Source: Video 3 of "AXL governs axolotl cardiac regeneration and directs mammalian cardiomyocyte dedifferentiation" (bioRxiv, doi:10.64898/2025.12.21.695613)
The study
The authors freeze-injure the tip of the ventricle in axolotls (8-11 cm long) with a liquid-nitrogen-chilled probe, follow the heart over the following weeks, and study which cells and signals respond to the injury.

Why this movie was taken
It belongs to the basic description of the injury model. The same heart was filmed before injury (Video 1), 14 days after (Video 2) and 28 days after (Video 3, this file by its caption; no label in the frames confirms it). The transgenic animal expresses the calcium reporter GCaMP6 (CAGGs::H2b-GCaMP6s), which becomes fluorescent on binding calcium. The anaesthetised animal lies on its back with the chest open and the beating heart exposed, under a widefield zoom microscope. Single panel; one fluorescence channel, pseudocoloured by intensity with the Fiji "fire" LUT (dark blue/purple low, orange to yellow/white high). 284 frames; frame interval and scale are not given, and no clock or scale bar is visible in the sample frames.

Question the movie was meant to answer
How do calcium signal and ventricle outline change through the heartbeat at this stage, and does any region behave differently from the rest?

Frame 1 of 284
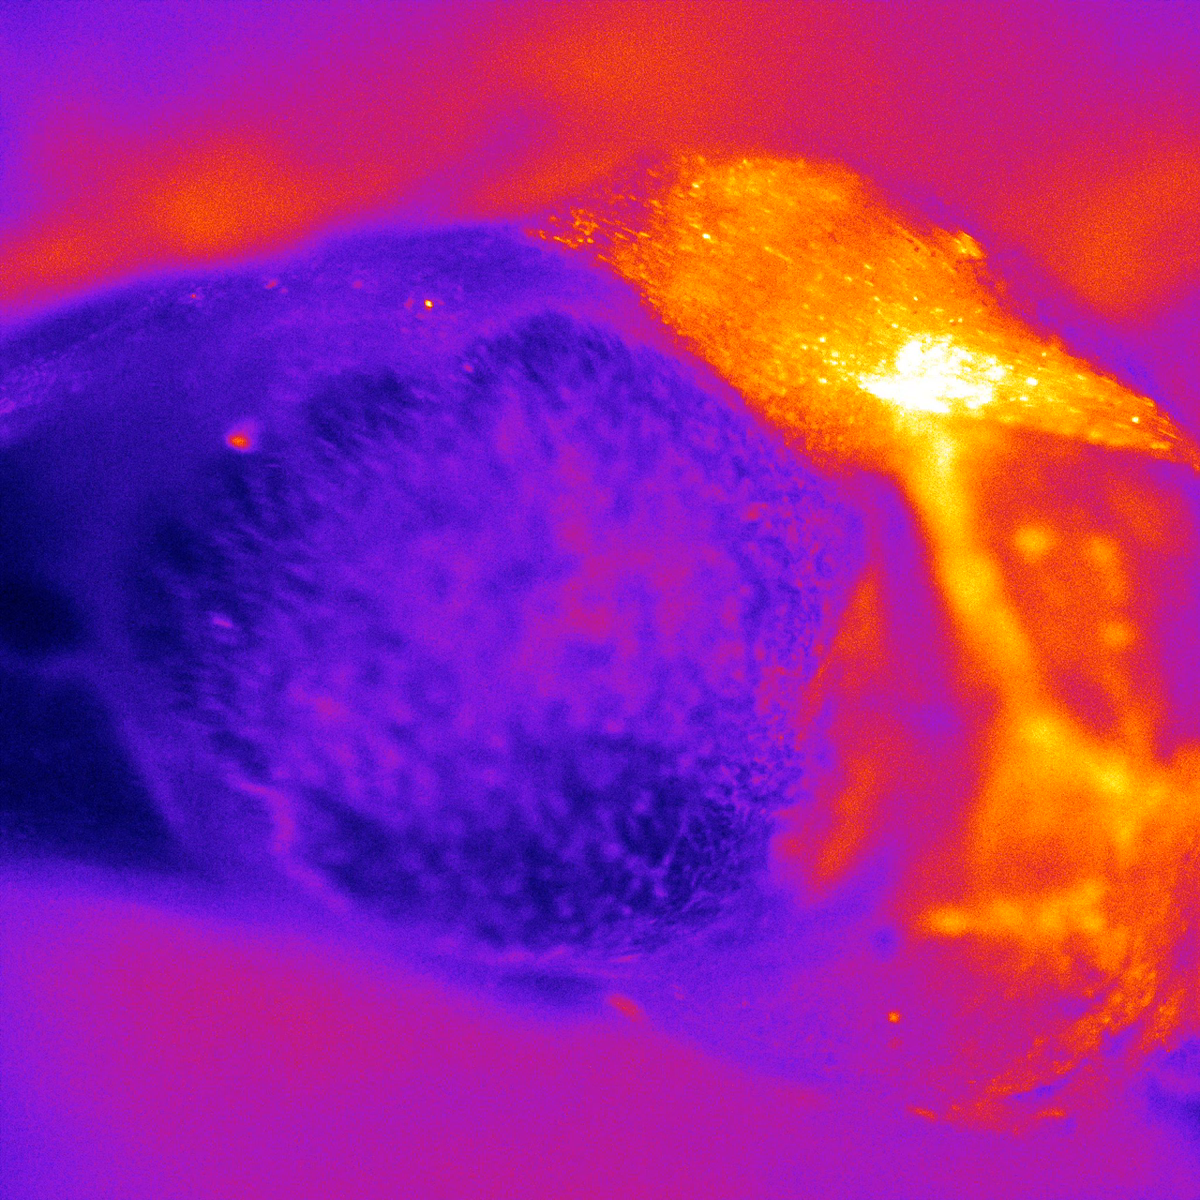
The axolotl heart has one ventricle, a spongy chamber of muscular trabeculae under a very thin compact wall (PMC9705478), filled by the atria and emptying into the outflow tract. In each beat, an action potential passes between coupled cardiomyocytes and calcium enters the cytosol, partly from internal stores. Calcium binding to troponin drives contraction, and its removal lets the wall relax and refill. H2b-GCaMP6s is histone-tethered, so it should report nuclear calcium. In mouse cardiomyocytes the nuclear transient peaks and decays later than the cytosolic one (PMC4405540), and GCaMP6s itself releases calcium slowly (PMC5138832), so the signal should trail the calcium that drives force. The movie tests whether myocardium at the frozen tip, 28 days after cryoinjury, again joins this cycle. Muscle that has recovered should brighten and shorten with its neighbours, whereas a scar would stay dim or be pulled passively.

Here the ventricle is broad and rounded, its GCaMP signal is low, and its mottled surface is consistent with trabeculae separated by light-absorbing blood. One frame cannot say whether the chamber is full or already contracting, because a reporter that lags would still be dim early in systole. The signal is weaker along parts of the margin, but curvature, thickness or blood could cause this, so I would not call it scar yet. The intensely fluorescent tissue beside the ventricle is probably body-wall muscle or other non-ventricular tissue; its brightness alone does not show active calcium release.

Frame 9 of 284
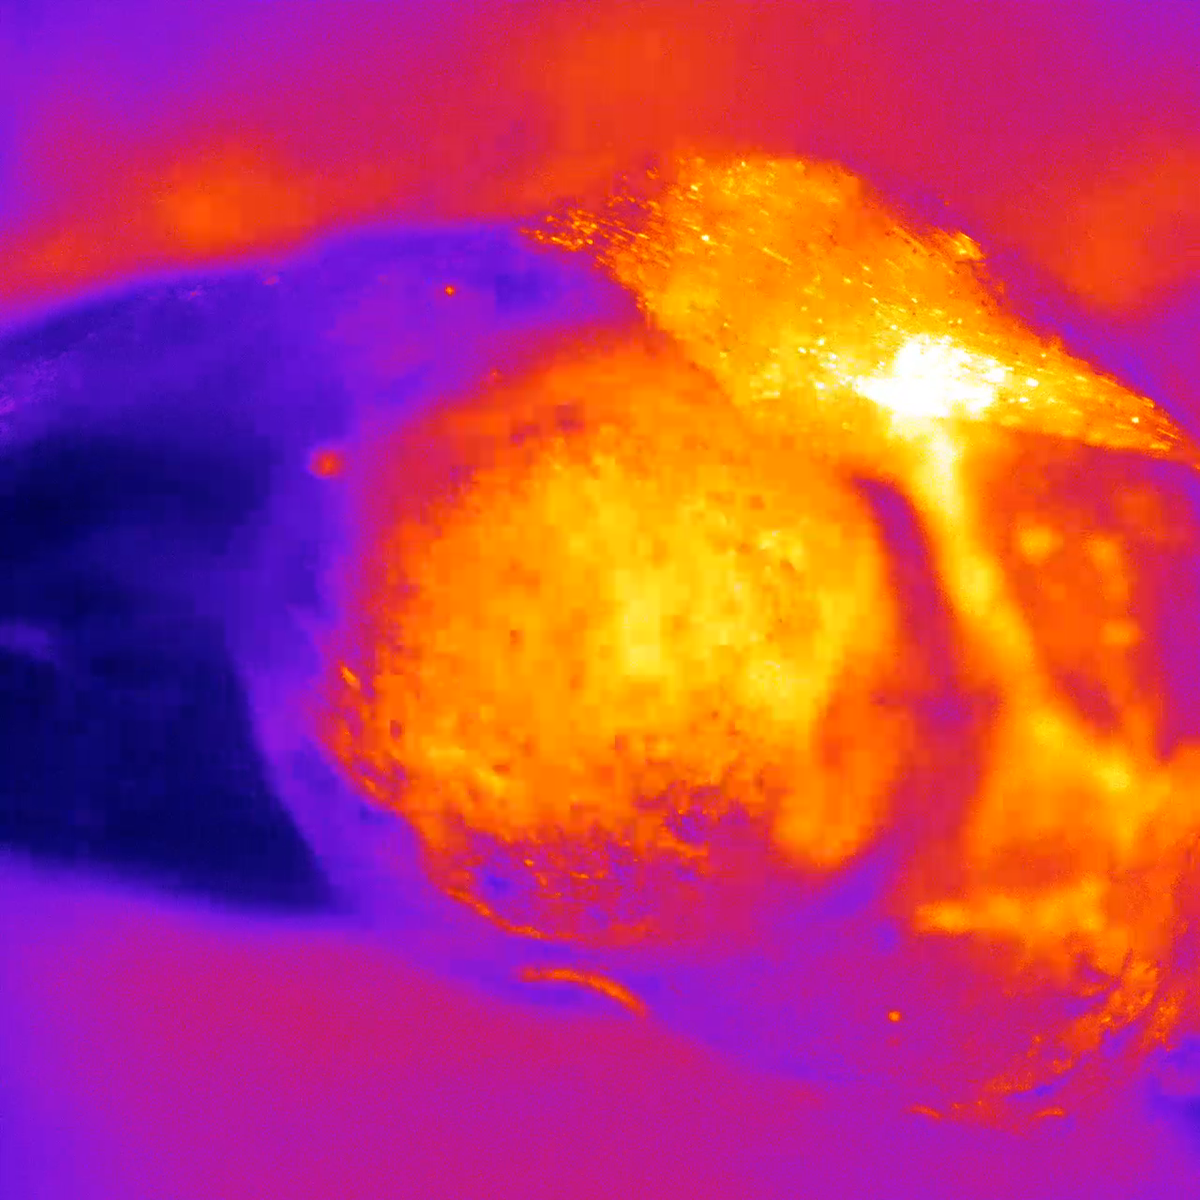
The ventricle is in systole: the nuclear calcium reporter rises across most of the myocardium as the chamber narrows and its free side, away from the intensely fluorescent tissue, draws inward. Inward movement is fastest in the first frames and then slows, so the muscle was already contracting at frame 1 while it still looked dim. The signal keeps climbing as the movement slows, as expected if nuclear GCaMP lags behind the cytosolic calcium driving contraction. Blood leaving the trabecular spaces and the thickening wall should also add brightness, and one fluorophore cannot say how much of the rise they supply.

The middle of the chamber begins brightest, and the side nearer the intense tissue overtakes it by about frame 7. Brightness therefore does not mark the activation site.

One strip along the lower margin lags: its signal rises only modestly and patchily. Its surface nevertheless shrinks steadily with the chamber and is not stretched, which argues against a slack scar. Injured tissue with fewer coupled cardiomyocytes is possible, but overlying blood, wall curvature or later activation fit too. The neighbouring intense tissue changes little, so it is not clearly following this beat.

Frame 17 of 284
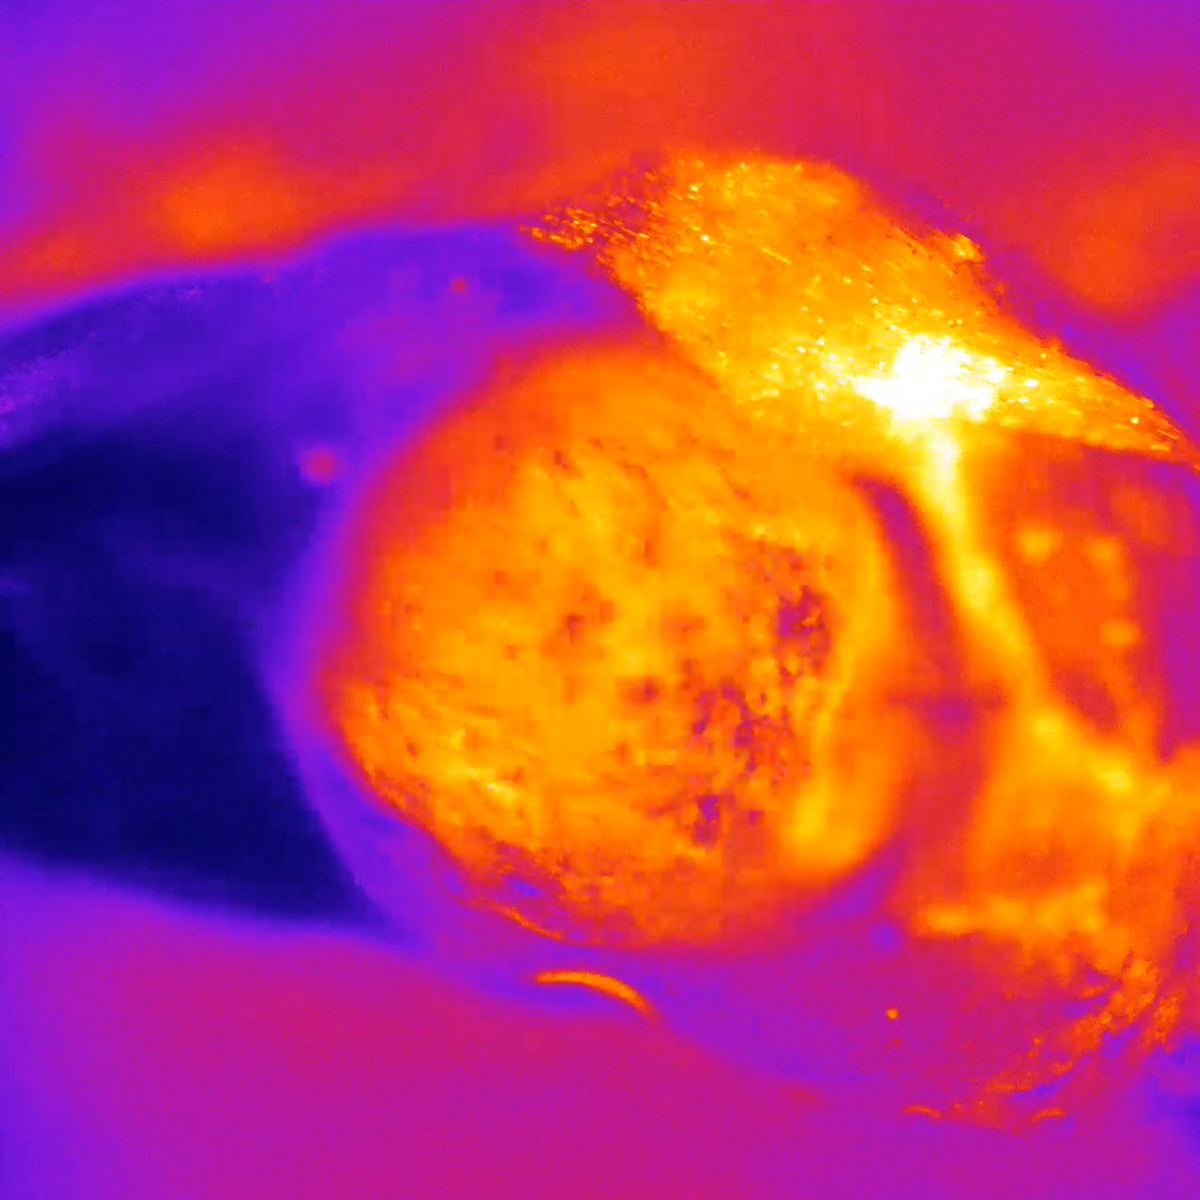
The ventricle passes its calcium peak and begins recovery, with cardiomyocytes probably returning calcium to the sarcoplasmic reticulum and exporting the rest. The nuclear GCaMP signal climbs to about frames 13-14 and then drops quickly, while the free end stays drawn in. Calcium is therefore falling before the bulk of the chamber refills, as expected if calcium must fall before the wall can relax.

Dark patches open from frame 15 on the side near the intense tissue, which had been brightest. They appear as gaps in a brighter meshwork, and the surface there stretches by about 6% per frame at frames 15-17, before the free end moves out. This fits blood entering trabecular spaces on that side as it relaxes first. Early calcium recovery probably contributes, but the stretch makes blood at least as likely a cause of the darkening.

The lower strip that lagged at frame 9 brightens across most of its width and peaks with the rest of the ventricle near frame 14, then stays close to its maximum at frame 17. It also keeps shrinking until about frame 13, a little longer than its neighbours. Most of it therefore looks like working muscle that starts slightly late. Slow conduction through healing tissue is possible, but so is the normal activation order.

A small patch at the strip's edge stays dim throughout and remains a candidate for residual injury.

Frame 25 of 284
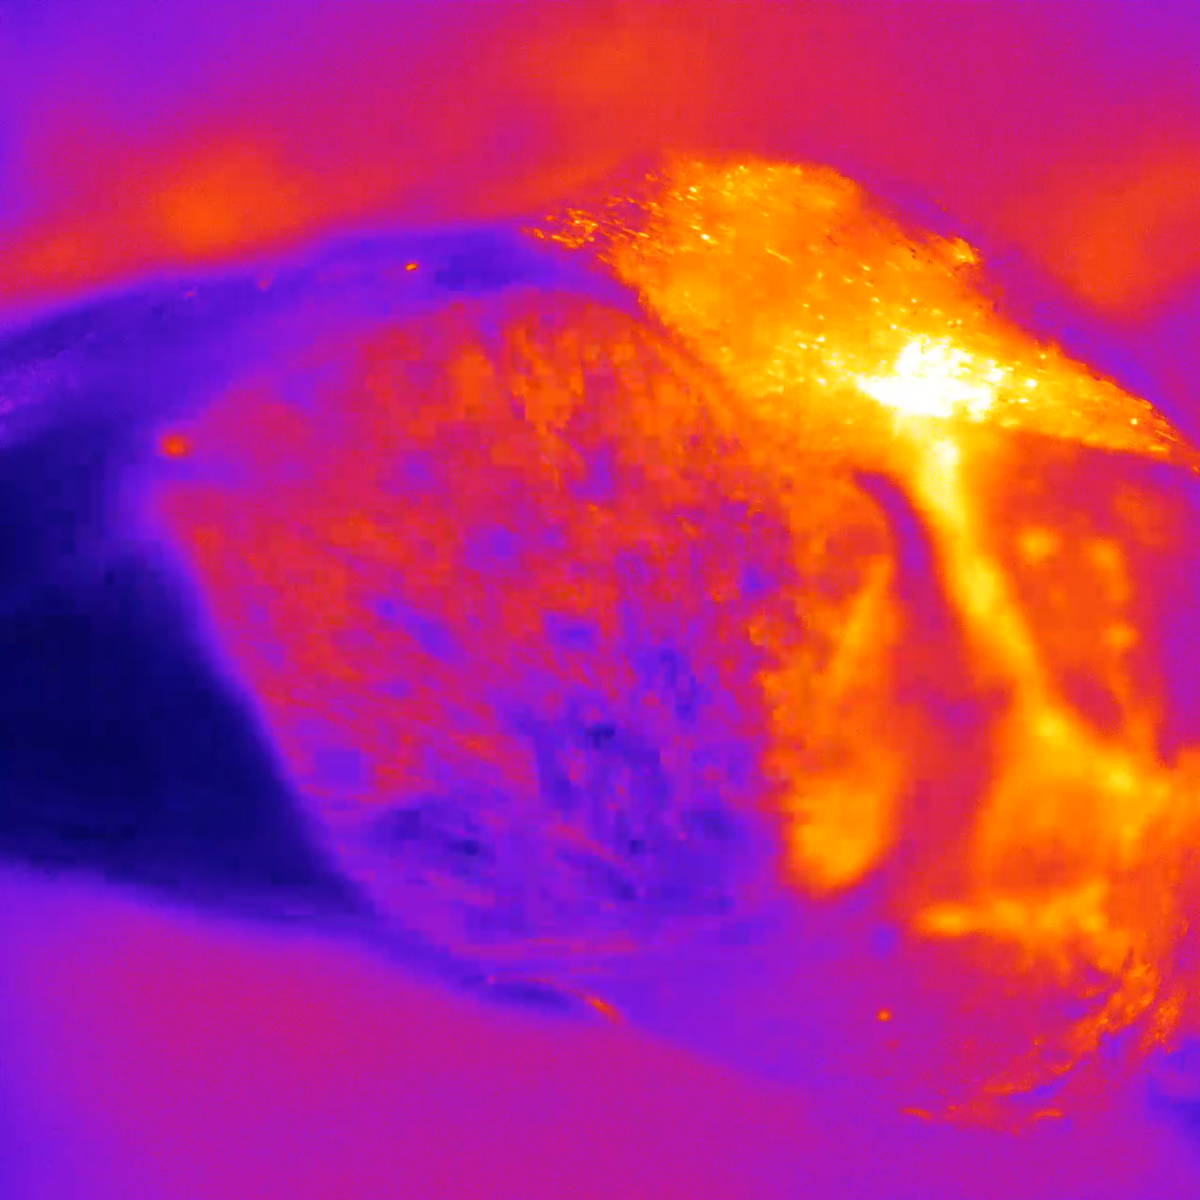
The ventricle relaxes and refills in two steps. The nuclear GCaMP signal stops falling at about frame 18 and holds, even recovering slightly, through frame 22, while the free end starts outward. It then drops steeply as the free end moves rapidly outward. The first step is probably early recovery and local blood entry near the intense tissue: the dark patches there partly close by frame 22 while darkening shifts toward the lower strip. The second fits calcium leaving troponin and cross-bridges detaching across the chamber, with inflowing blood. The free end is halfway out by frame 23, about two frames before the signal is halfway down, so the reporter also trails relaxation. Thinning muscle and light-absorbing blood probably exaggerate the late dimming.

Recovery is uneven. The lower strip darkens abruptly at frames 23-25, just as its surface stretches fastest, so thinning and blood masking are good explanations, although a shorter transient could add to it. Muscle next to the intense tissue stays brighter.

A lobe beside the ventricle behaves differently behind a sharp border: it reaches its own maximum at frame 22, about eight frames after the ventricle. Its delayed timing makes it probably the outflow tract, the conus, whose wall is muscular and contracts after the ventricle in the axolotl (PMC9705478).

The flank near the free end dims ahead of its neighbours but stretches smoothly with filling. Early recovery, curvature or residual injury could explain it.

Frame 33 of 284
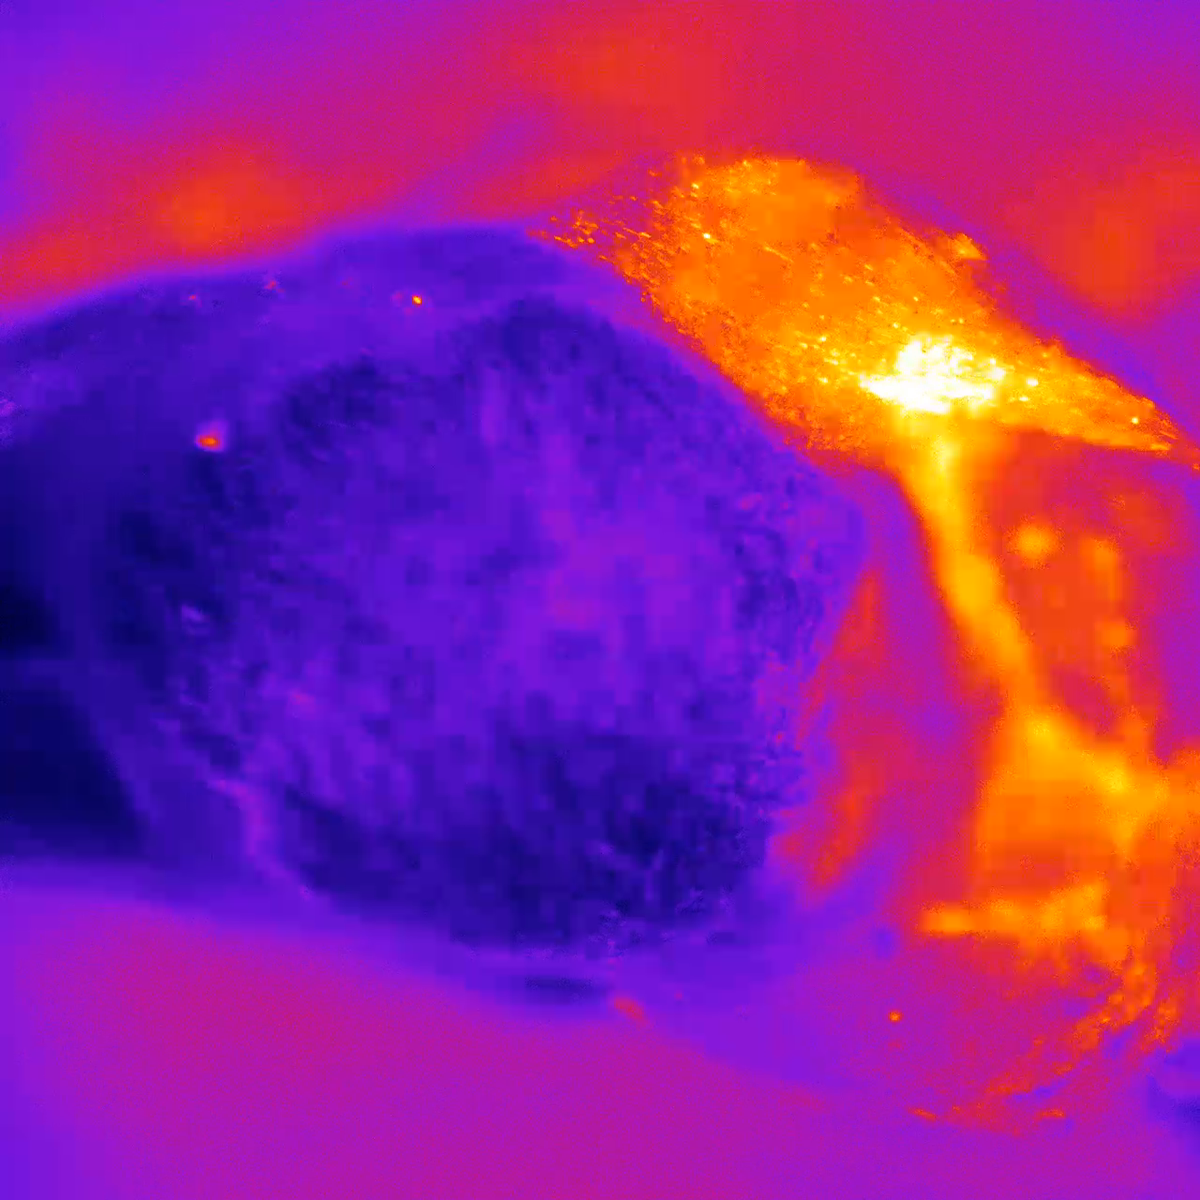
The ventricle finishes filling and begins the next contraction within this interval. Nuclear GCaMP falls fastest until about frame 28, and the chamber is largest at about frame 29. The surface then starts to shrink from frames 29-30, and by frame 33 the free end has come back roughly 40% of its inward path while the signal is only just past its minimum at frames 31-32. The dim, rounded ventricle at frame 33 is therefore already in early mechanical systole, and frame 1, which it resembles, was at least as far into it. The muscle leads because contraction follows cytosolic calcium, whereas this reporter is nuclear and slow.

Relaxation at the free end is regional. The early-dimming flank bulges outward by frames 28-29, while an adjoining patch at the margin keeps more signal and a pointed, less expanded contour. It fades and rounds out by frame 31. Calcium may persist there, delaying cross-bridge detachment; thicker muscle holding less blood would also look brighter. This patch could be injury-border myocardium with slow conduction or slow calcium removal, but a normally late-relaxing region would behave similarly. The bulging flank could be yielding, injured wall or simply earlier-relaxing muscle.

The neighbouring lobe dims and narrows as the ventricle fills. This fits its own delayed contraction cycle as outflow tract, although the swelling ventricle may also cover it.

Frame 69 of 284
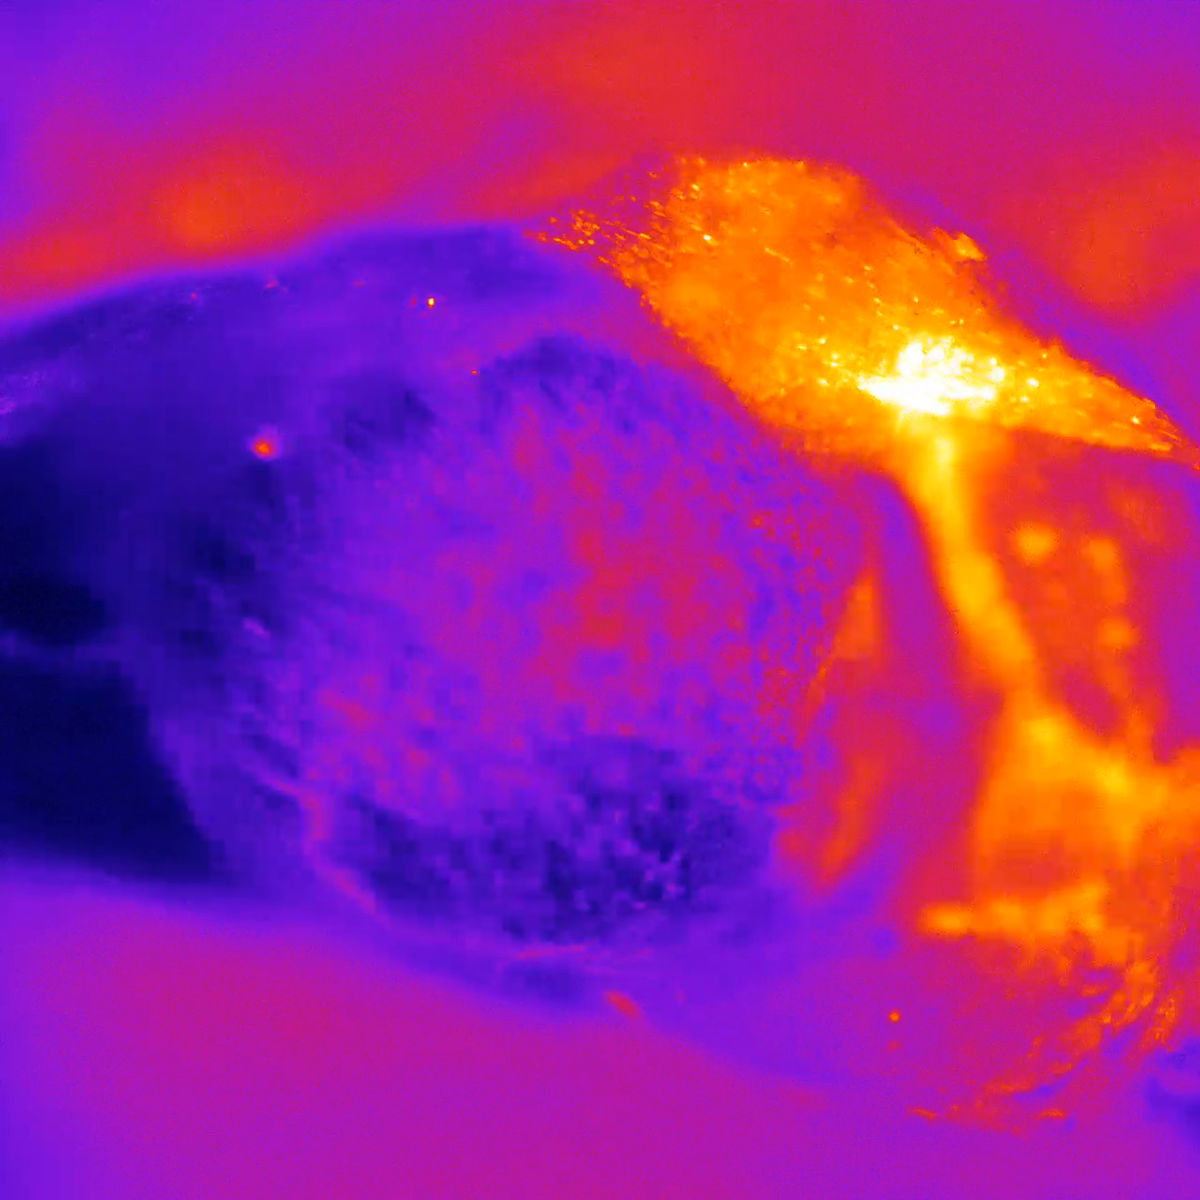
The ventricle completes another full beat and enters the next: the chamber is well contracted and calcium is rising by frame 39, calcium peaks at frame 47, and the chamber is fully expanded again by about frame 62. The wall is already drawing inward by frame 63, and at frame 69 the nuclear calcium signal climbs behind it. Peaks at frames 14 and 47 put the cycle at about 33 frames, with no sign of a dropped or irregular beat.

The regional pattern also repeats. The lower strip lags at frames 39 and 69 and stays below its neighbours at frame 45, while the free-margin patch again keeps signal and a pointed contour at frame 63. These differences therefore belong to stable anatomy, conduction or tissue state, and are not one-beat irregularities. Residual injury could cause them, but so could normal activation order, blood or curvature.

The neighbouring lobe again peaks late, at frame 55, is still bright at frame 57 after the ventricle has begun recovering, and dims by frame 63. This late timing favours outflow tract over atrium, which normally activates before the ventricle.

